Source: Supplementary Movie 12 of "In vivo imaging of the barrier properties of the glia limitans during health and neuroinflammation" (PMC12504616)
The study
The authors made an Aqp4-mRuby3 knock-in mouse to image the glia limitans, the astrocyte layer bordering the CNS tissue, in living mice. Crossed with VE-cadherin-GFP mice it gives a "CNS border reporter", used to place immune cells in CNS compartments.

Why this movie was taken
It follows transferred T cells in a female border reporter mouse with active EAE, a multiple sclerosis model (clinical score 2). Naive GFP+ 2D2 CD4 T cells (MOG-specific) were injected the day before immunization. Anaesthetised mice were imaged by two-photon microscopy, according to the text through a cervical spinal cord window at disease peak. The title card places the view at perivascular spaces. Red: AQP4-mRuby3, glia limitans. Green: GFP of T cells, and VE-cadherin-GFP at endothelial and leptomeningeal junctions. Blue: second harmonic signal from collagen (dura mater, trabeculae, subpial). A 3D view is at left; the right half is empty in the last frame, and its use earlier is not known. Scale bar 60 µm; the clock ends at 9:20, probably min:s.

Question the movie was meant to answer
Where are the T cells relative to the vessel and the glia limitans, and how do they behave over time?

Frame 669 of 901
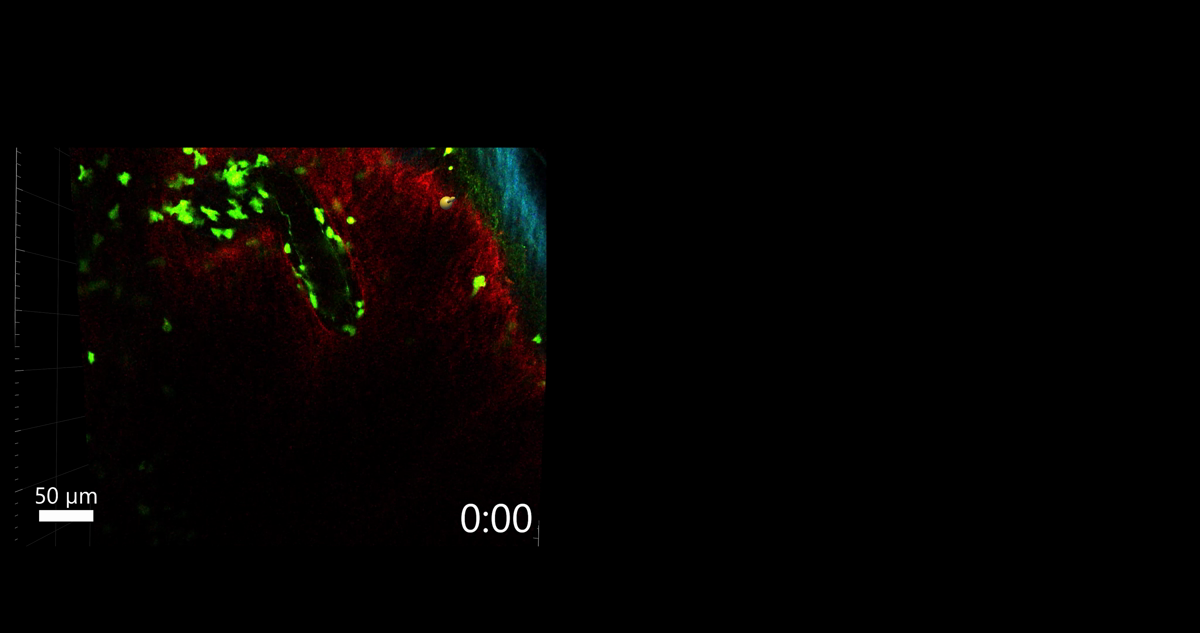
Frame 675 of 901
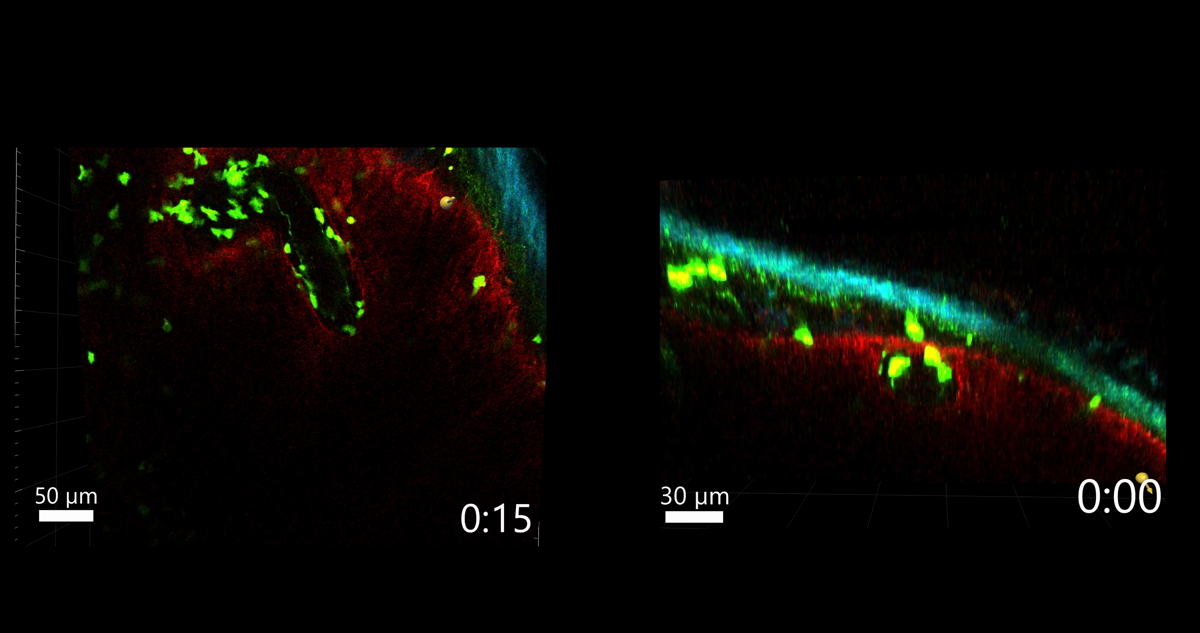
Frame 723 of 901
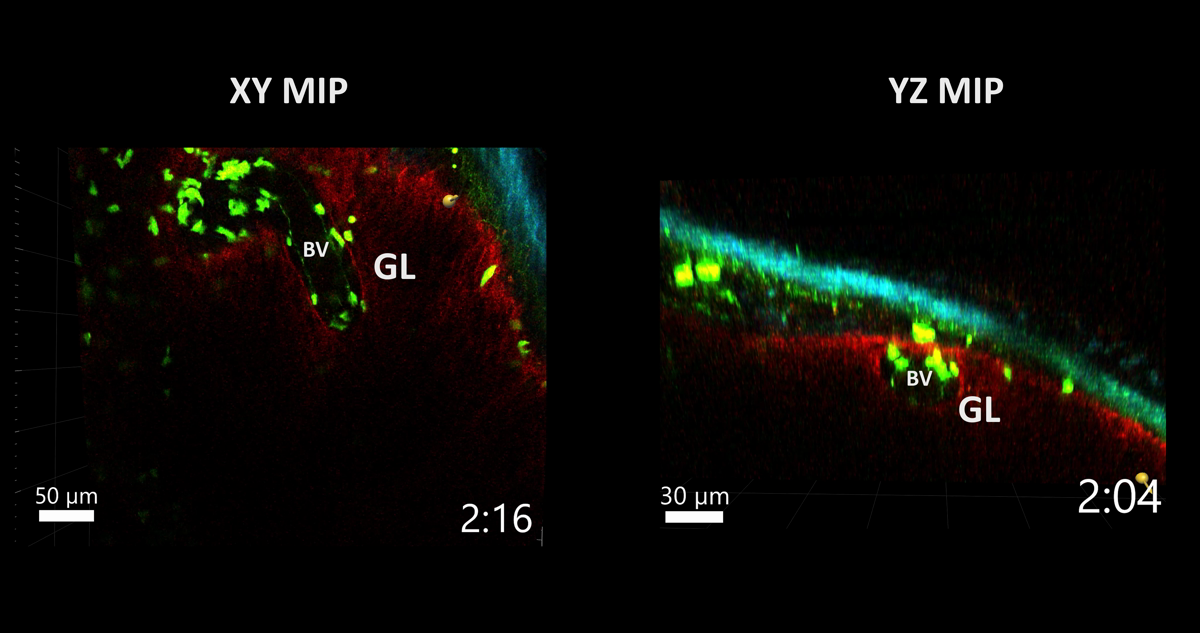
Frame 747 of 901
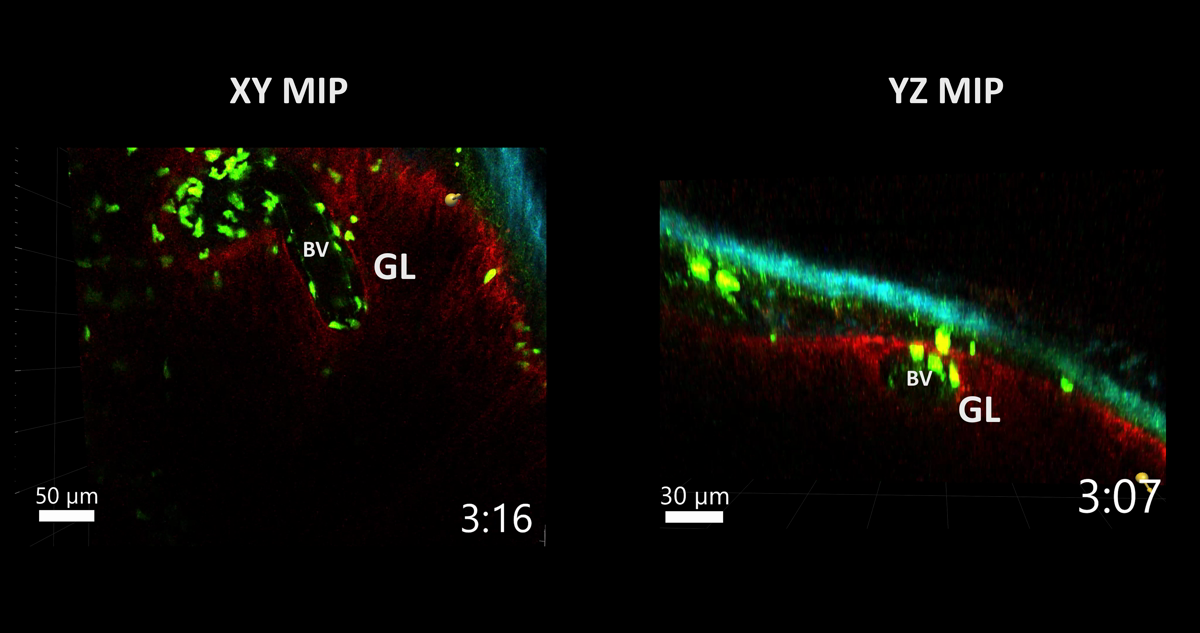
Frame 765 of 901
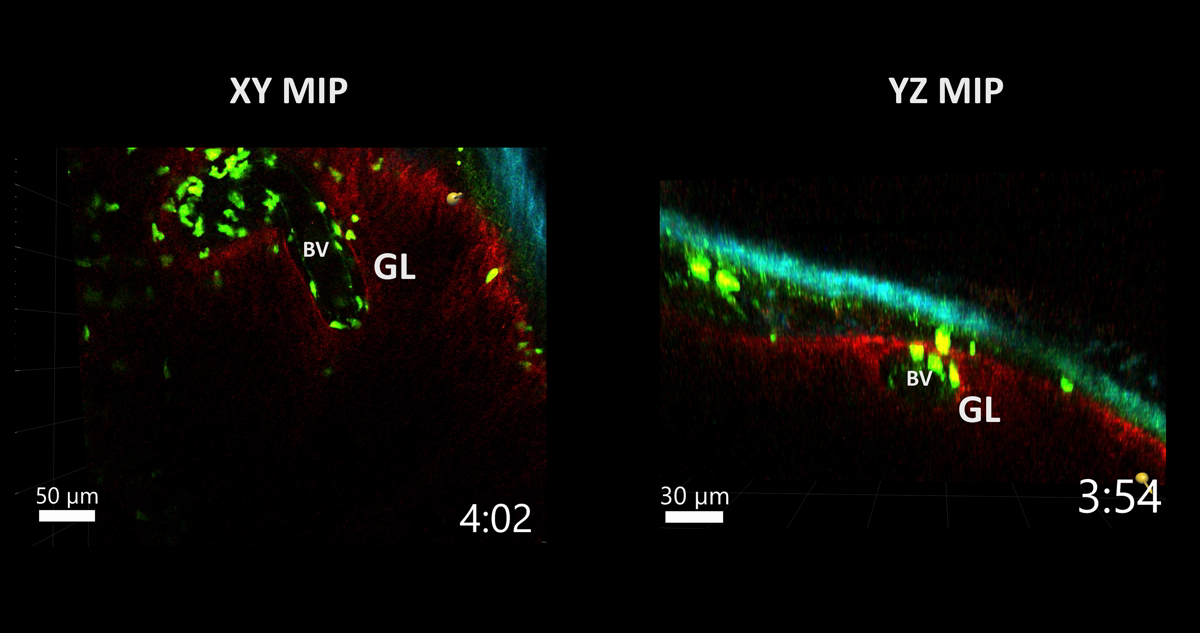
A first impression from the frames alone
A polarised T cell within the surface AQP4 layer moves outward, as a cell leaving the cord would. Seen: at 0:00 this T cell lies in the AQP4-rich layer with a broad body and a short tail pointing into the cord. It then elongates obliquely, roughly along the local AQP4 streaks, shifts toward the outer edge over several volumes (roughly 20-30 µm in total, by eye), thins to a dim sliver at that edge by 4:20-6:12, and is gone by 6:18. Known: a crawling T cell usually trails its tail, so an inward tail fits outward travel. Inference: the T cell may be passing from the subpial tissue back to the subarachnoid space. If so, the glia limitans is crossed in both directions at peak disease. The notes tracked the single steps but not the whole polarised path. A change of depth on a sloping surface remains a serious alternative, because the sliver also dims.

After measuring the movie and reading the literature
T cell moves outward at cord surface, exit unproven
One T cell just under the surface of the inflamed spinal cord crawled about 12 µm outward in four minutes and then left the single optical slice being shown, so the movie cannot tell whether it left the cord or only changed depth.

What is missing comes first: no per-volume distance from this cell to the AQP4 surface can be measured, so exit from the cord is untested. What is secure, for one cell, is a net outward crawl in the surface layer followed by loss from the displayed slice.

The panel labelled XY MIP behaves as a thin optical slice, with ten real volumes about a minute apart. The opening depth sweep places the cell in depth at 0:00. The rim passes over its position at about plane 491 and the cell is bright from about 499 to 543, so it starts beneath the surface with its top close to it.

The view itself glides: cell, tissue and the drawn slicer handle move together within single volumes. Counting only the jumps at new volumes, the cell moves about 12 µm in four minutes; one of the four jumps is slightly backward. The bright front stops 13-16 px short of the rim's outer edge in the later volumes. Only a dim streak reaches that edge, from about 3:16 to 6:18.

Slice shift is the obvious artefact. Brightness falls about tenfold at one volume change and is flat within volumes. Later slices match planes 517-531 of the sweep, where the cell was saturated at 0:00. So the cell, not the slice, moved out.

Its direction is open. On the curved flank, outward in the image can mean through the glia limitans or downslope beneath it. Red matching mildly favours upward loss, but blue barely supports it. The bright body is outside the rim in 0 of 10 volumes. Loss from the slice is ordinary, up to 8 segmented cells per step, and another flank cell moved inward in the image.

The paper uses this movie for enlarged perivascular spaces. Fig. 9 reports directional CD4 crawling below the glia limitans; Supplementary Fig. 8 shows static positions; crossing is shown inward only, for CD8 cells in Movie 15. By eye, 0 of 3 other movies shows a clear outward crossing. PMC6335416 shows, by photoconversion, that cells from brain parenchyma reach lymphatics in EAE, so exit is plausible (inference).

I give exit about 25%. One cell supports no statement about two-way traffic. Raw stacks, with distance to a fitted AQP4 surface in every volume, would settle it.

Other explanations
1. True exit through the glia limitans (about 25%). For: starts under the surface, inward tail at 0:00, net outward motion, dim extension to the rim edge. Against: bright body seen outside the rim in 0 of 10 volumes; one backward jump; no depth record.

2. Crawling along or within the sloping layer, or changing depth (the best explanation, about 70%). For: single slice on a curved flank; the paper reports most cells moving in XY, with more directionality below the glia limitans. Against: not directly shown either.

3. Display motion or slice shift alone (under 3%). Against: brightness and position change abruptly at new volumes and little within them, and an unmoved cell was saturated at all matched planes. It does inflate the raw path by about a third.

4. Bleaching or death (under 3%). Against: segmented T cells stay at 21-30 per volume and other flank cells persist. One cell's death is not formally excluded.

5. The orange sliver as a static autofluorescent structure. A separate orange spot does persist, but the sliver is absent at 0:00 and essentially gone by the 8th volume, and lies in the cell's path. Blur from the cell above or below, or AQP4 overlap, could make it.

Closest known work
PMC12504616 (source; opened): nearest. Same mouse line and cells; reports CD4 crawling below the glia limitans and inward CD8 crossing. Left as new: only a possible outward crossing, 1 cell, not shown.

PMC6335416 (opened, passages): in EAE, cells photoconverted in brain parenchyma are later found in cribriform lymphatics and cervical nodes. Same: cells leave the parenchyma. Differs: brain, bulk label, no live crossing.

PMC5116921 (review; opened, passages): T cells traffic between leptomeninges and CSF and can reattach and invade. Differs: exchange lies outside the glia limitans.

PMC8899531 (opened, keyword passages): T-cell entry past the glia limitans; the keyword search returned nothing on exit.

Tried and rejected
YZ panel: it cuts through the vessel and very probably does not include this cell; it gave only a vertical shift of at most ~4.4 px, about 2 µm.

Tissue drift: first inferred from registration, then replaced by display motion because the slicer handle and the cell glide together within volumes.

Other flank cells: apparent tracks are few and linked by eye. One goes the other way, from (537,339) to (516,345) over the first four volumes, into the red rim; one near (527,331) drifts outward to (537,326) but already lies in low red. No second outward rim crossing.

Is vanishing special? No: 0-8 of about 21-30 segmented cells are lost at each volume step and 1-8 appear (that segmentation may include the slicer handle).

Movie 15: straightened YZ panels showed the circled inward cell, no clear outward one by eye.

Sweep-plane spacing (~0.5-0.7 µm) is a rough inference and used only as a range.

